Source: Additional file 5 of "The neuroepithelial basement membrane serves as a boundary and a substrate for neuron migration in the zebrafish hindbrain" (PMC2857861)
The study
The authors ask how the tissue around facial branchiomotor neurons, including the laminin-containing basement membrane at the ventral surface of the hindbrain, affects the migration of these neurons. They use live imaging, mutants, morpholinos and cell transplants.

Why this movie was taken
It shows a live lamininα1-/- mutant embryo, for comparison with a wild-type movie (Additional file 4). Green is isl1:GFP, which marks branchiomotor neurons; red is BODIPY TR methyl ester, a dye that stains all membranes. Single panel, lateral view, confocal maximum intensity projections; anterior is left, posterior right, dorsal up, ventral down (printed compass). The dashed white line, drawn by the authors, marks the ventral limit of the hindbrain. Blue, magenta and white dotted outlines each mark one tracked cell. Filming began at 24 hours post-fertilization, one image every 6 min; the printed clock runs from 0 to 60 min (11 frames). No scale bar is given.

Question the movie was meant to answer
Without lamininα1, do the outlined neurons move, and if so in which direction and how far relative to the ventral limit of the hindbrain?

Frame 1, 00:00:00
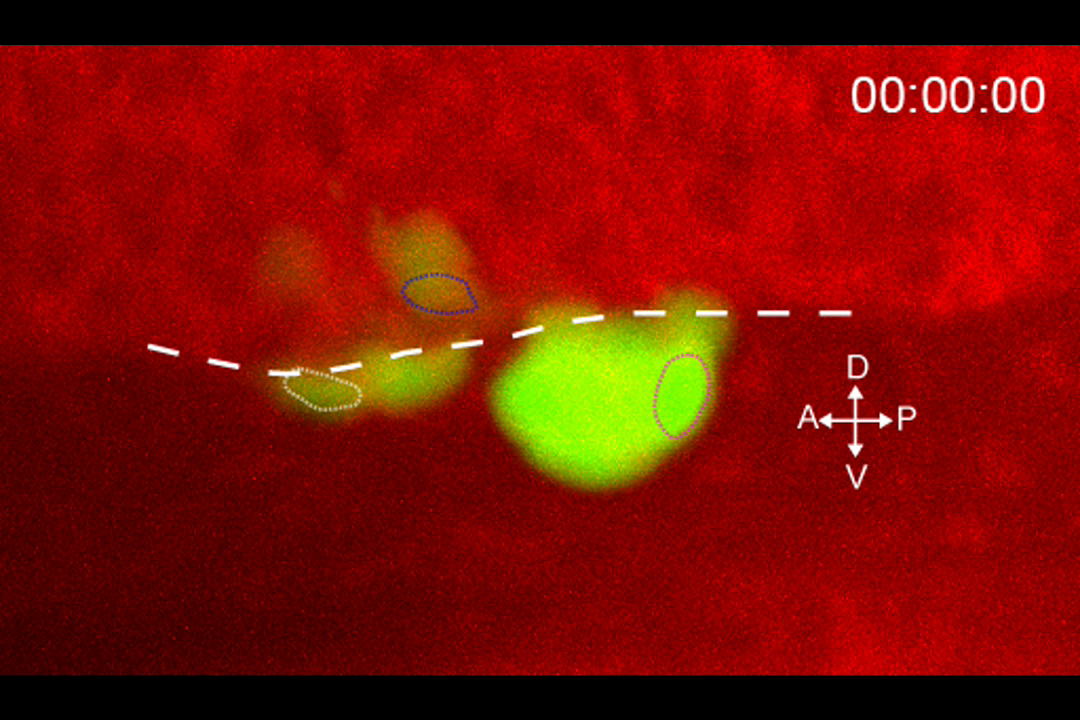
Facial branchiomotor neurons are at work here, marked by isl1:GFP in a hindbrain whose membranes are all stained by BODIPY. In zebrafish these neurons are known to be born in rhombomere 4 and to migrate posteriorly to rhombomeres 6 and 7, travelling close to the ventral (basal) side of the neuroepithelium. There the epithelium rests on a laminin-rich basement membrane, which could serve as a substrate for migration, a barrier that keeps neurons inside, or a scaffold that organises the epithelium. Removing lamininα1, which is needed to build much of that sheet, tests what it does for the neurons.

At 24 hpf the mutant neurons are already misplaced. Most of the GFP signal, including a large, tightly packed mass of neurons, lies ventral to the hindbrain limit, in the more weakly stained territory below the neuroepithelium. The magenta- and white-outlined cells are both beyond the limit, whereas the blue-outlined cell is still just dorsal to it, among a few dimmer neurons. This suggests that the boundary no longer contains them, probably because the basement membrane is defective, although laminin itself is not labelled. A single frame cannot show whether they crossed actively or were displaced, and the projection merges depths, so cells in the mass cannot be counted.

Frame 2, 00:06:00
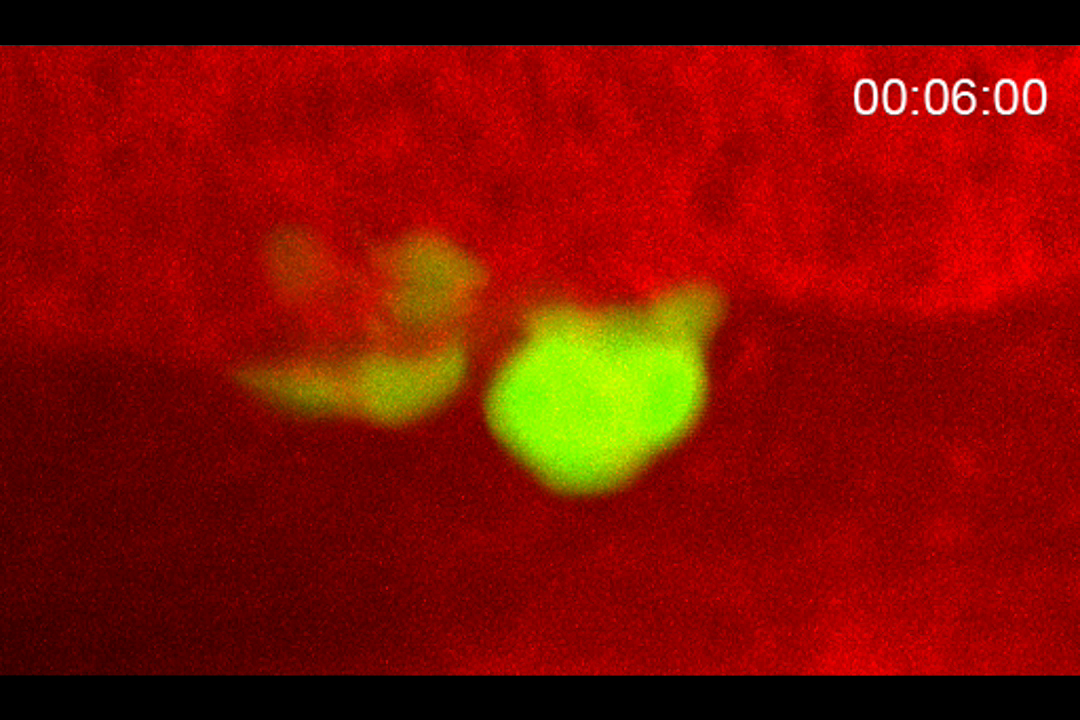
The neurons outside the hindbrain are still active cells, changing shape within six minutes, but none has clearly set off posteriorly. In the anterior ventral group, the neuron at the white-outlined position has drawn out a tapered tip pointing anteriorly, just beneath the hindbrain's ventral limit. The tip gains about a third of the outlined cell's length, several times the shift of the surrounding tissue. This is probably a protrusion probing the territory outside the neuroepithelium, though a passively stretched cell would look similar.

The packed mass, where the magenta-outlined cell lay, shifts anteriorly by only a small fraction of a cell width, while a dimmer lobe still reaches dorsally to the limit. The BODIPY-stained hindbrain around it shifts the same way by about as much, so the mass is more likely being carried with the tissue than moving or rounding up on its own.

Inside the hindbrain, the GFP-positive neurons around the blue-outlined position have lost some dorsal extent but have not clearly crossed the limit. The outlines are absent here, so identities are inferred from position, and one interval cannot establish net migration.

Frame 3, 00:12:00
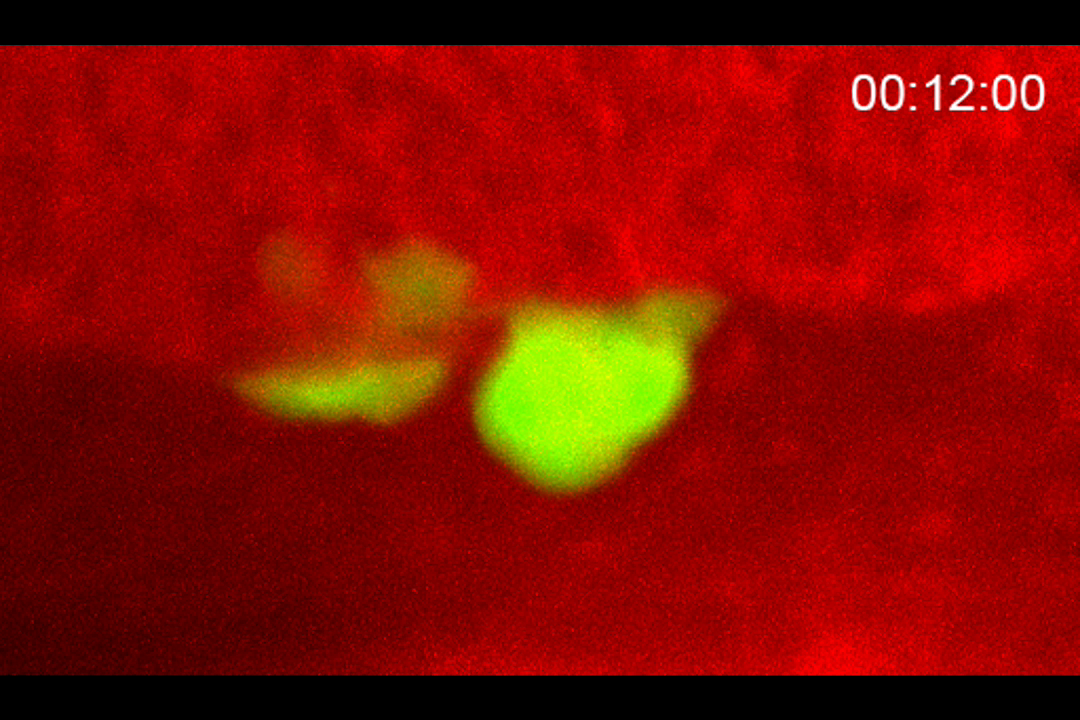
The neurons remodel individually, with no sign of collective posterior migration. The dimmer lobe at the dorsal-posterior corner of the mass changes from rounded to pointed just beneath the hindbrain limit. Its tip nearly holds its place while the mass below and the BODIPY-stained hindbrain beside it both shift anteriorly, so relative to the tissue it reaches slightly posteriorly. This may be a neuron extending a protrusion in the normal migratory direction, so some motility could persist in the mutant, but no cell body has followed it.

In the anterior ventral group, the posterior end withdraws more than the anterior tip advances. The group becomes shorter and brighter in GFP, suggesting retraction or contraction toward its anterior end, or cells overlapping in the projection.

The neurons inside the hindbrain and the anterior face of the packed mass shift about as far as the surrounding tissue, so their movement is probably drift. The posterior face of the mass draws in about twice as far, by a little under half the width of the magenta-outlined cell, so the mass also becomes more compact from behind.

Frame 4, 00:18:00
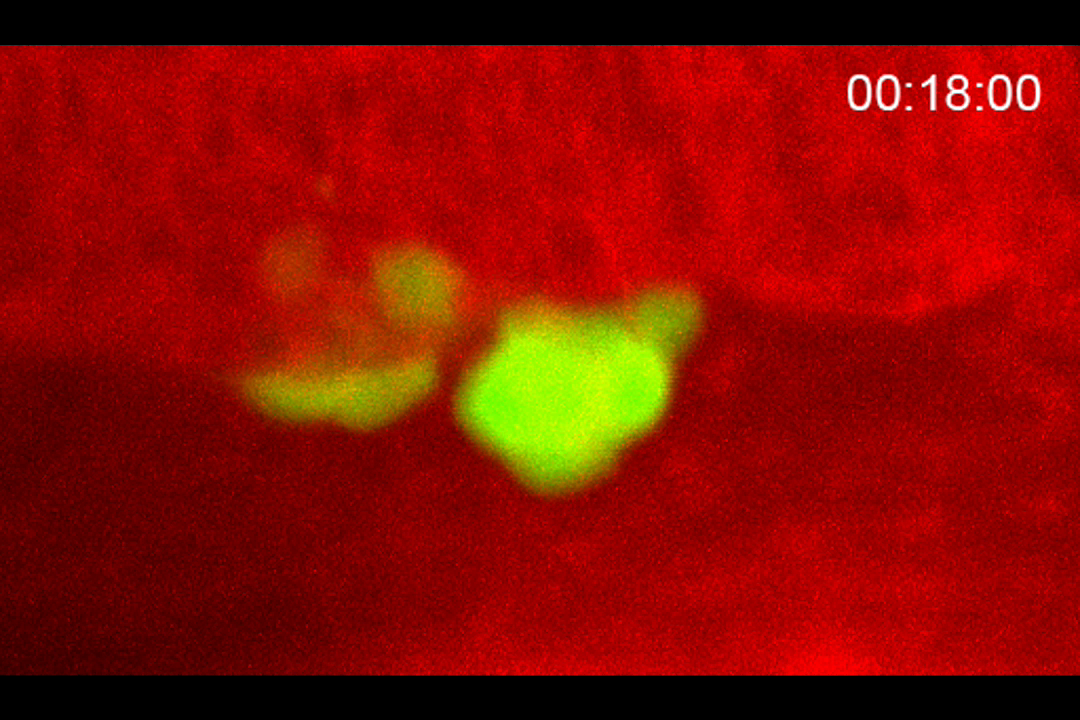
The posterior-pointing extension has not become migration. The dimmer neuron at the dorsal-posterior corner of the mass has pulled its tip back and rounded up, and it now stands out as a distinct, smooth lobe just beneath the hindbrain limit. Protrusions may therefore form here but fail to gain lasting traction, perhaps for want of a laminin-rich substrate, although a cell being reshaped by its neighbours would look similar.

The packed mass shifts anteriorly by a fraction of a cell width at both its front and rear faces. The nearby BODIPY-stained tissue moves the same way and about as far, so the mass is riding with the tissue and need not be sliding beneath the neuroepithelium.

The other neurons fail to keep up with that drift. The brighter neuron inside the hindbrain becomes more compact while its centre hardly moves, and the anterior ventral group nearly holds its place at both ends. Relative to the tissue passing over it, the group's tip loses a little ground, so it is not leading an advance here; it may be held by an attachment outside the hindbrain, or may simply have retracted. No neuron clearly crosses the limit.

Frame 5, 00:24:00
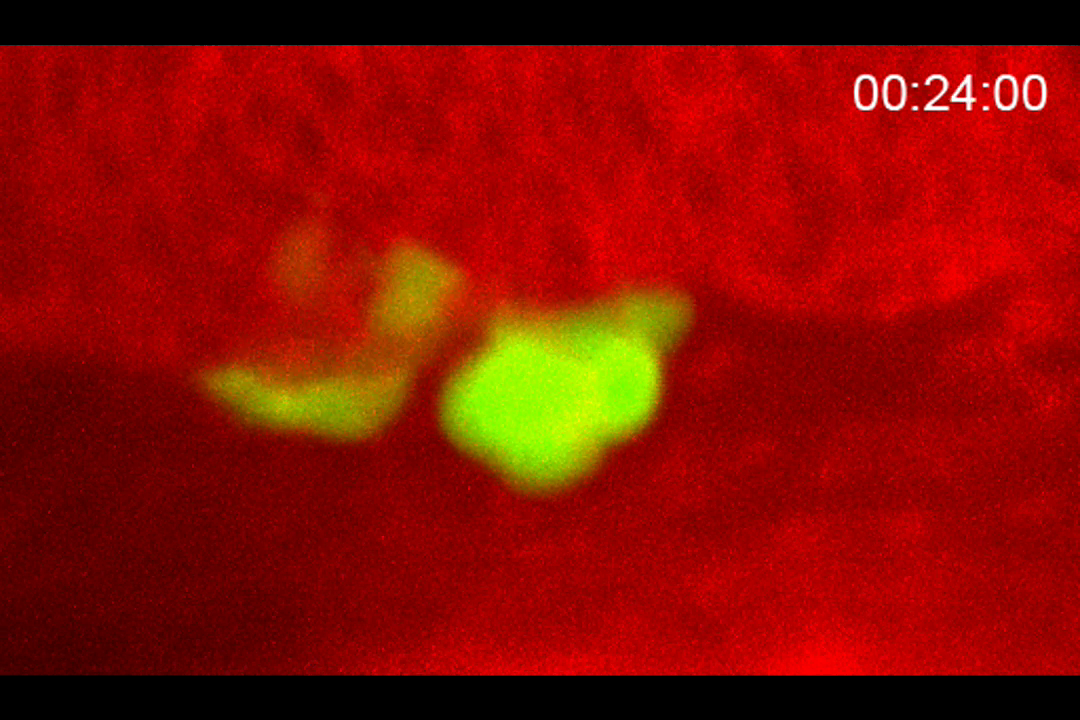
The anterior ventral neurons now move, but anteriorly, opposite to the normal route toward rhombomeres 6 and 7. Their tapered tip advances by about half the white-outlined cell's length just beneath the hindbrain limit, and the posterior end follows, so the group translates rather than merely stretching. The hindbrain tissue above it shifts several times less, so active crawling on an alternative substrate outside the hindbrain is plausible, though one step could also reflect pulling by neighbours or recoil after the group had lagged.

The packed mass also moves anteriorly, but only about as far as the BODIPY-stained tissue beside it, so it is probably being carried.

Inside the hindbrain, the brighter neuron changes from rounded to elongated along the dorsoventral axis. Faint GFP now links its ventral end to the posterior end of the group below. It may be extending a process through a weakened basement membrane, but overlap in the projection could mimic this link, and its cell body has not crossed.

The dorsal-posterior lobe merges more smoothly with the mass and moves with the tissue, again without posterior progress.

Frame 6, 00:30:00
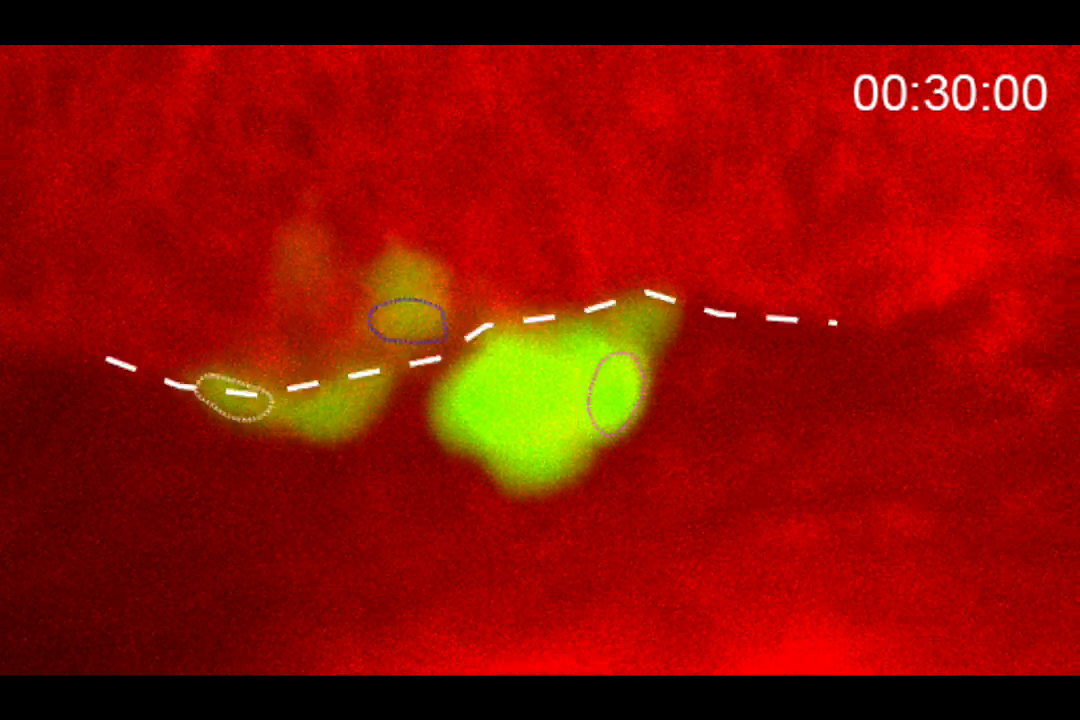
The neurons outside the hindbrain keep shifting anteriorly, still with no posterior migration, and the authors' outlines, back at this half-hour mark, show that they do so unequally. The white-outlined neuron has moved a little over its own length since the start, about twice as far as the hindbrain tissue above it, and its tip again outpaces that tissue in this step. Some movement of its own, by crawling or by being pulled, is therefore likely. The magenta-outlined neuron remains at the posterior face of the packed mass, ventral to the limit. It has moved about one cell width, close to the shift of the neighbouring tissue, so it has mainly been carried along. The blue-outlined neuron has moved less than half its length anteriorly, no farther than the tissue, and more than half its height ventrally, but remains dorsal to the limit.

The anterior group now resolves into a slender white-outlined neuron, lying along the limit, and a rounder one behind it, so the two are probably changing shape separately. The blue-outlined neuron occupies only the ventral part of the hindbrain signal. The elongated "neuron" I described at 24 min may thus be two overlapping cells. The dorsal-posterior lobe tapers up to the limit, perhaps keeping contact with the neuroepithelium.

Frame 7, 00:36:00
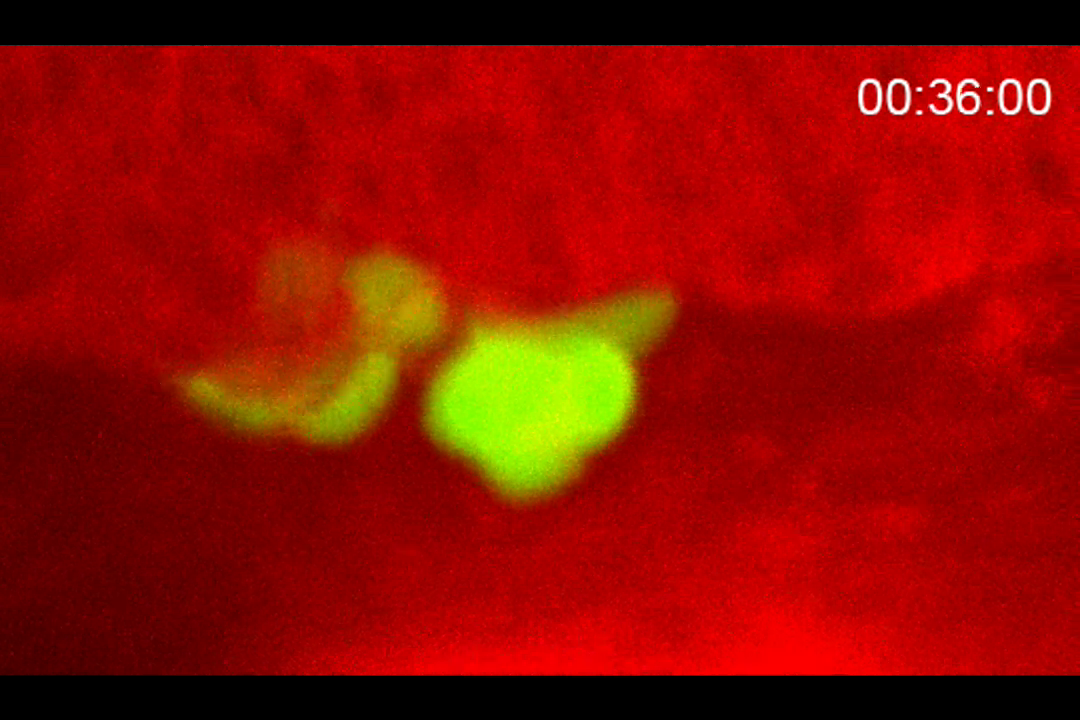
The neurons keep changing shape without migrating posteriorly. The rounder neuron behind the white-outlined one becomes crescent-shaped, and its posterior end now curves dorsally to meet the ventral end of the GFP-positive cells around the blue-outlined position. GFP at the junction brightens clearly, which strengthens the 24 min link between neurons inside and outside the hindbrain. One may be reaching through a weakened basement membrane, or the cells may adhere at the limit, but overlap in the projection remains possible and no cell body clearly crosses. The white-outlined neuron's tip narrows, but it moves anteriorly only as far as the BODIPY-stained tissue, so it gains no ground in this step.

The packed mass also moves with the tissue and bulges slightly further ventrally. The dimmer dorsal-posterior neuron is drawn out into a posterior-pointing projection whose tip moves slightly less than both the mass and the neuroepithelium. An anchor on the neuroepithelium would carry the tip forward with it, so a brief posterior extension, or a hold on some other structure, fits slightly better, though the difference is small. The magenta-outlined neuron, inferred from position, still forms the rounded posterior face of the mass.

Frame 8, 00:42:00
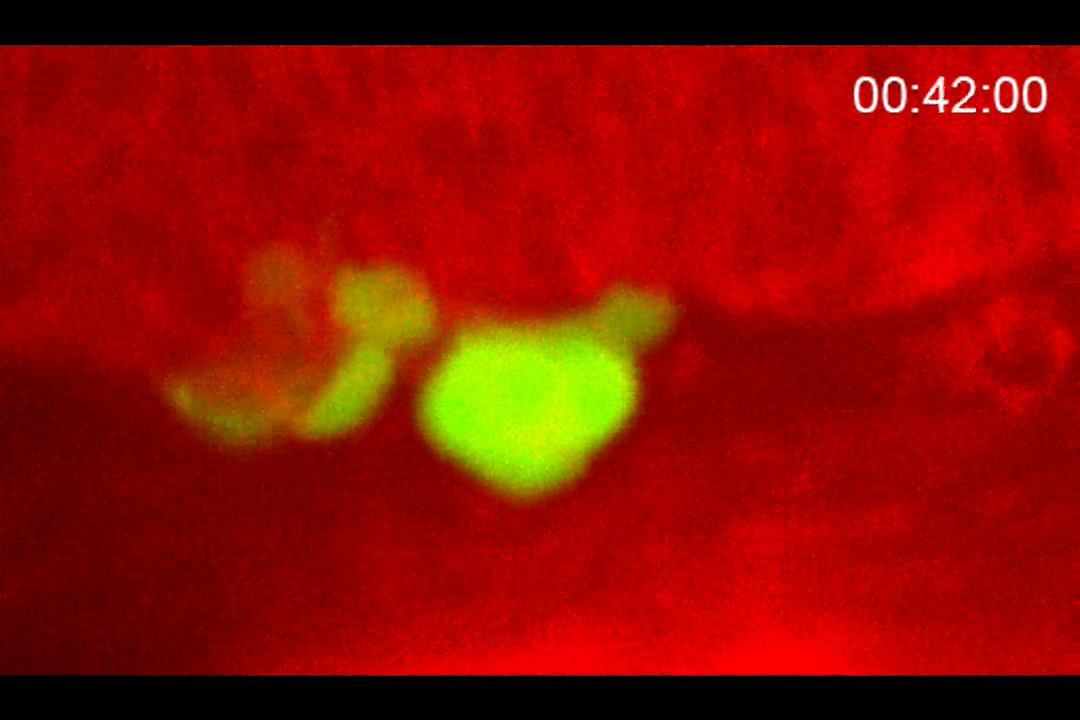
The neurons at the hindbrain limit continue to reshape one another's contacts, and still none migrates posteriorly. The crescent-shaped neuron behind the white-outlined one straightens into an oblique spindle, its dorsal end broadly abutting the GFP-positive cells around the blue-outlined position. Those cells shift slightly anteriorly, as the tissue does, and slightly ventrally. This fits adhesion or a cell squeezing across a weakened basement membrane, but projection overlap remains possible and no complete crossing is visible. The white-outlined neuron's tip moves anteriorly with the hindbrain tissue while its GFP dims, perhaps because the cell is spreading or changing depth.

The packed mass smooths its ventral bulge and widens slightly while its posterior face holds, so this step is rounding rather than sliding. The dimmer dorsal-posterior neuron rounds up behind a narrow neck and its tip barely moves, so the projection of 36 min was not followed by posterior migration.

Farther posteriorly, a BODIPY-stained ring outside the hindbrain becomes distinct. It lacks GFP, so it is probably another cell or a vessel drifting into view or into focus, not a migrating neuron.

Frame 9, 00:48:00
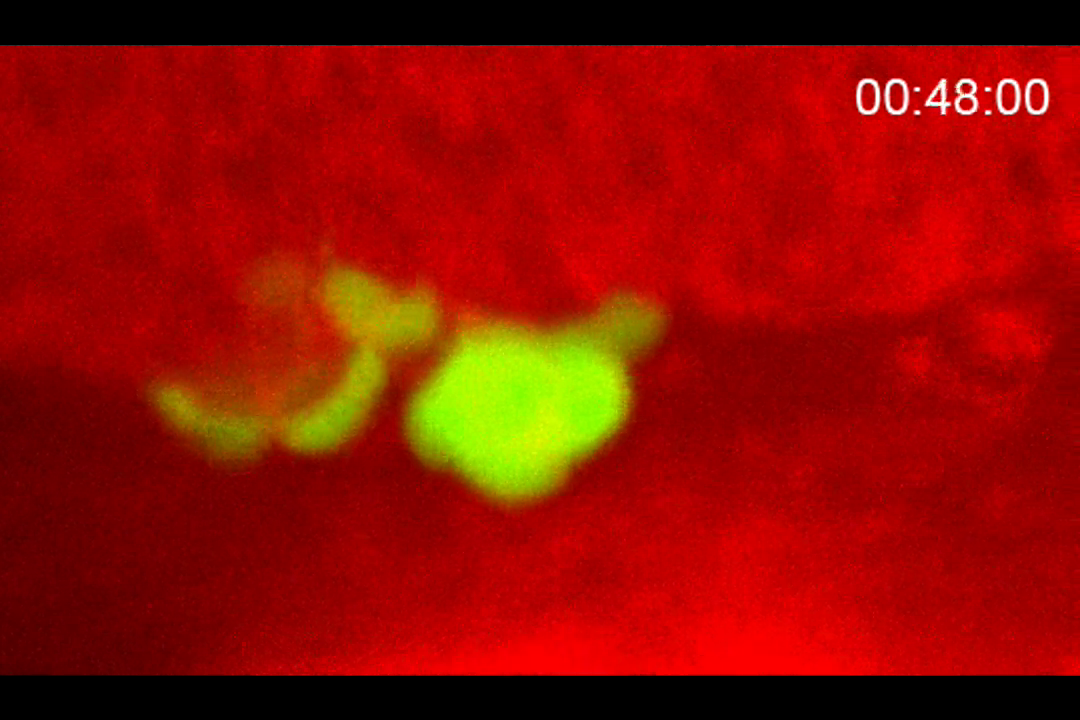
The neurons outside the hindbrain separate and bend individually. The white-outlined neuron and the spindle behind it, which overlapped at 42 min, now part at a narrow gap. The white-outlined neuron's tip advances along the limit about twice as far as the hindbrain tissue above it, so part of its movement is its own or a neighbour's pull. Each side of the gap becomes a slender crescent, and together they cup a rounded area that contains only faint GFP but is as strongly stained with BODIPY as the hindbrain. Neuroepithelium or an unlabelled cell is therefore probably bulging ventrally there, and moulding against it could explain part of the bending. The anterior crescent has two GFP maxima, so it may contain a second, dimmer cell behind the outlined one. Its GFP also recovers, making a change of depth or overlap likelier than spreading for its earlier dimming.

Around the blue-outlined position, the GFP-positive cells resolve into a dorsally tapering neuron and a rounder posterior one. The spindle still touches them, but no cell body crosses.

The packed mass and its dorsal-posterior neuron shift anteriorly about as far as nearby BODIPY-stained features, so drift explains most of this step. Small lobes sharpen along the mass's ventral edge, suggesting local rearrangement without posterior migration.

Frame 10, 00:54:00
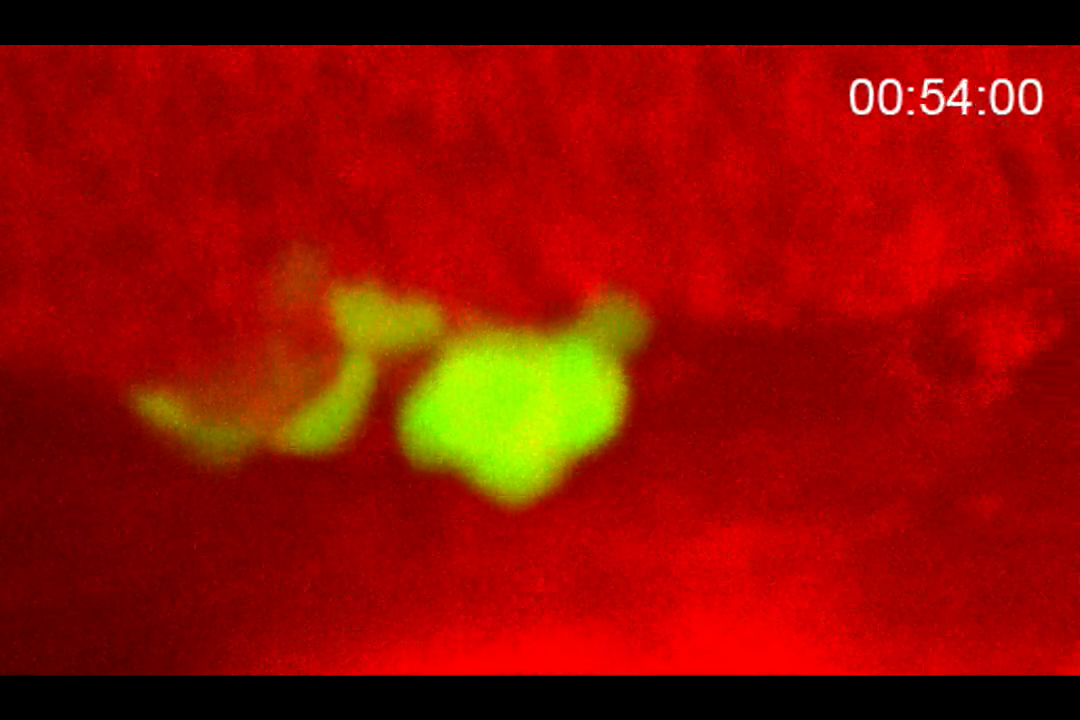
The anterior ventral neurons draw farther from the rest, with no posterior migration. The white-outlined neuron, identified by position, advances anteriorly along the hindbrain limit by a fraction of a cell length. Its tip and both bright parts of its crescent move by similar amounts, about twice the shift of the nearby BODIPY-stained tissue, so it translates rather than only stretching. This favours some active movement, though pulling or pushing by unlabelled neighbours is possible. The spindle behind it hardly moves at its front end, so the GFP-poor gap between them persists and becomes fainter.

Around the blue-outlined position, the GFP-positive cells lose their dorsal taper and settle slightly ventrally, as if withdrawing from the neuroepithelium toward the spindle. Tilting or a change of depth could look the same, and no cell body clearly crosses.

The packed mass moves slightly less than the tissue as its ventral tip sharpens, while the dimmer dorsal-posterior neuron moves anteriorly little more than the tissue does, so any retraction is small. The GFP-negative ring farther posteriorly changes shape and shifts anteriorly much faster than its surroundings, so non-neuronal cells or a vessel outside the hindbrain are probably moving on their own.

